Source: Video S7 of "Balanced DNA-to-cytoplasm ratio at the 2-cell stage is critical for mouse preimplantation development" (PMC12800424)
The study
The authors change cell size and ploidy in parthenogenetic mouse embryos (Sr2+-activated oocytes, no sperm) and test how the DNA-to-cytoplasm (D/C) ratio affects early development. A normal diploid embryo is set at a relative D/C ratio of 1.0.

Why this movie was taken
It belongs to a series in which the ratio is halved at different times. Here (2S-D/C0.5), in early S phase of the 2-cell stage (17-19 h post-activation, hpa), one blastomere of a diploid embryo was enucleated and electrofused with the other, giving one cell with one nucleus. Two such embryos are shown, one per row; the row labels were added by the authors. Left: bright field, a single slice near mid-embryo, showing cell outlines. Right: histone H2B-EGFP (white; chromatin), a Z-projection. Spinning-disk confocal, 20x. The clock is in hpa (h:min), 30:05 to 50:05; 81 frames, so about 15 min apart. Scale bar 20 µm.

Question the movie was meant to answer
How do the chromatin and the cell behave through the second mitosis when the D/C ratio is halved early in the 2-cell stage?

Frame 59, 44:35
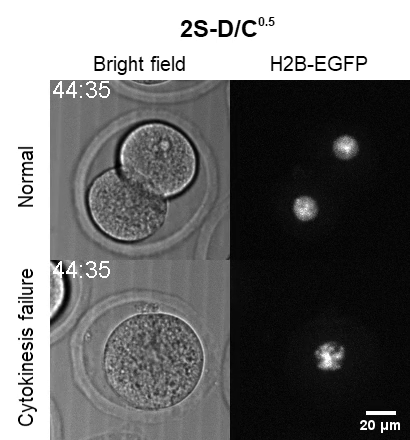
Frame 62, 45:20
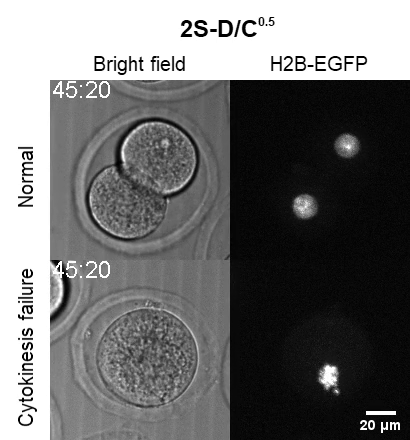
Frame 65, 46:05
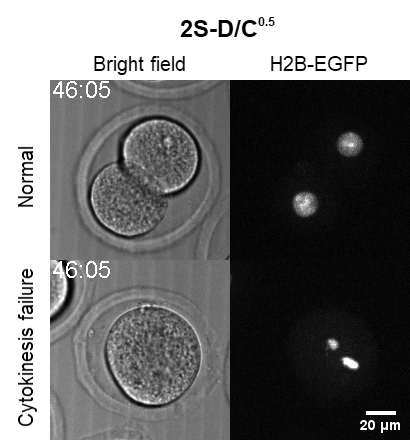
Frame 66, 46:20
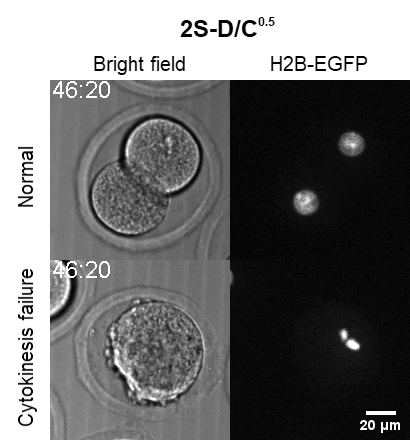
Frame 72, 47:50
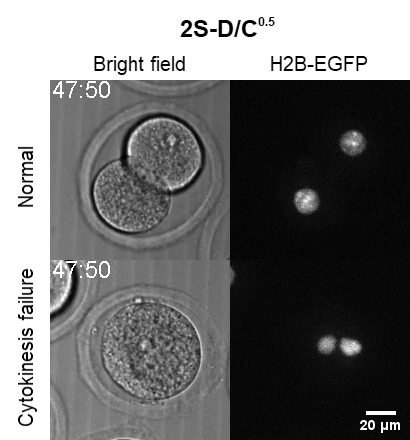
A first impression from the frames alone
Contraction and blebbing take over one hemisphere, the one farthest from the chromosomes, instead of forming a ring. Seen: the cortex on one side flattens at 46:05. By 46:20 roughly half the outline carries many blebs, while the cortex nearer the chromosome sets stays smooth. A one-sided notch sharpens at 46:35-46:50, blebs are gone by 47:05, and the cell is nearly round again by 47:50. Known: furrow signals from the midzone and asters normally focus RhoA into an equatorial band, and cortex near a displaced spindle usually gets more signal. Inference: the far cortex contracting most is unexpected. In a cell this large, the signal may be global at mitotic exit and locally suppressed near chromatin or asters, rather than delivered to the equator. The wider perivitelline space on the blebbing side is a rival mechanical explanation, since the zona could hold blebs down elsewhere.

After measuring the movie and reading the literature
A failed cleavage furrow that may be one-sided
In one oversized mouse embryo cell that fails to divide, bubbling and denting of the surface is strongest on one side, and for its first half hour that side lies about where the division plane meets the far surface, so it may be a broad, one-sided cleavage attempt that gives up.

Three things cannot be settled here: there is no spindle or cortical marker, depth is lost, and only one blebbing cell exists (1 embryo; 0 of 5 other movies show a blebbing hemisphere). What follows is about that cell.

When this oversized, single-nucleus embryo leaves mitosis, its lower-left surface flattens at 46:05, blebs at 46:20-46:35, carries a notch until 47:05 and is round again by 47:50. Edge signal points to 200-227 degrees in frames 65-69, with a peak five or more times that of the frame before. The event is real and mostly one-sided; some weaker signal on the upper side in frame 68 has no visible blebs.

The first reader's claim that contraction avoids the equator is not supported. The line midway between the two chromosome sets meets the far cortex at 227, 224 and 240 degrees in frames 65-67, within 23 degrees of the active direction. In frames 68-69, as the nuclei rotate, the gap grows to 57 and 43 degrees. So the match holds in 3 of 5 frames. It does not exclude a distance rule, because 'far from chromatin' and 'far equator' point nearly the same way in this cell.

Nor is 'far from the chromosomes' stable. At 45:50 the chromosomes lay about 13 um off centre toward the side that later blebs; they were nearly central when flattening began, and opposite only from 46:20. Whether contraction pushed them or the spindle carried them is unknown.

My preferred account, at about 55%, is a one-sided cleavage attempt that fails. The sets stayed close (17 um, then about 9-10 um), while the other embryo separated its sets widely and cleaved. In mmc7 one failing blastomere has a notch at one end of its equatorial line. In mmc4 one failing haploid cell gathers anillin on the far cortex, but not clearly on the equatorial line, which fits a distance rule as well. The zona may contribute; its gap was judged only by eye.

The paper reports regressing furrows, anillin-positive deformation at one or two sites, and stills of this embryo without the blebbing frames. One-sided furrows are known in fused Dictyostelium and cited for fused mammalian cells, and one-sided ECT2 gives a furrow that does not finish. What is left as new is the blebbing and its geometry in one cell: a new case of a known kind. Fast 3D imaging with tubulin and RhoA or anillin, with the spindle displaced, would separate equator from distance.

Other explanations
1. Global contractility suppressed near chromatin or asters (first reader), about 17%. For: near cortex (21-28 um from the sets) without blebs, far cortex (37-46 um) blebbing; the mmc4 anillin patch lies on the far side, off the equator. Against: chromatin lay toward the later-blebbing side 15 min earlier, and flattening starts when the sets are nearly central.
2. Zona mechanics, about 15% as main cause, likely a contributor. For: by eye the gap is wider on the left and the right side nearly touches the zona. Against: the widest gap seems nearer 180 deg than 217-227 deg, and blebs also occur at the bottom beside the zona. Gap was not measured. The zona-free movie (mmc5) gave no usable failure to compare.
3. Signal left where the chromosomes stood before anaphase, about 8%. For: 229 deg at 45:50. Against: 271 and 264 deg in the two frames before. No marker, so not testable.
4. Imaging artefact alone, about 5%. The outline thickens from 46:05, which is partly focus; but discrete blebs and a notch form and resolve while the zona stays in place.

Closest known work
Nearest opened: PMC12800424 (source): same embryo, furrow regression, anillin-positive deformation at one or two sites. Left as new: only the blebs and the geometry of the active side, in one cell.
PMC7349700 (opened): unilateral furrows in electrofused Dictyostelium, in spaces free of asters; cites unilateral furrows in electrofused PtK1 cells, Chlamydia-infected HeLa cells and mouse meiosis II, and describes a furrow slipping and failing. Differs: organism, several nuclei, furrows can complete.
PMC5177604 (opened): local ECT2 at one side of the equator of human cells gives a unilateral furrow that does not complete. Differs: imposed by light.
PMC6811537 (opened): mouse embryos made binucleate with drugs; nothing on one-sided furrows in the passages read.
PMC12013513, PMC9016623, PMC10709429, PMC7401816, PMC8065111, PMC8490981: abstracts only; asymmetric ring closure and removal of polar actomyosin, possible mechanisms.

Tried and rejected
First overlay used wrong panel edges; discarded. First texture segmentation took in the zona; its radii and offsets are not used. Polar outline fails in frames 62-64 and 70-74; frame 64 chromatin position was checked against a centre set by eye. Mmc5: one daughter separates (42:15-45:15), so not a usable failure. Mmc2: failing Hap cells show furrows that form and regress, but overlapping cells hide the geometry. Mmc3: seen at 30 min sampling, no blebbing noted. Mmc4: the Anillin(-) cell shows no patch, and the Anillin(+) patch drifts along the cortex and does not clearly fit the equator; not fitted numerically. Zona gap by angle was judged by eye only.

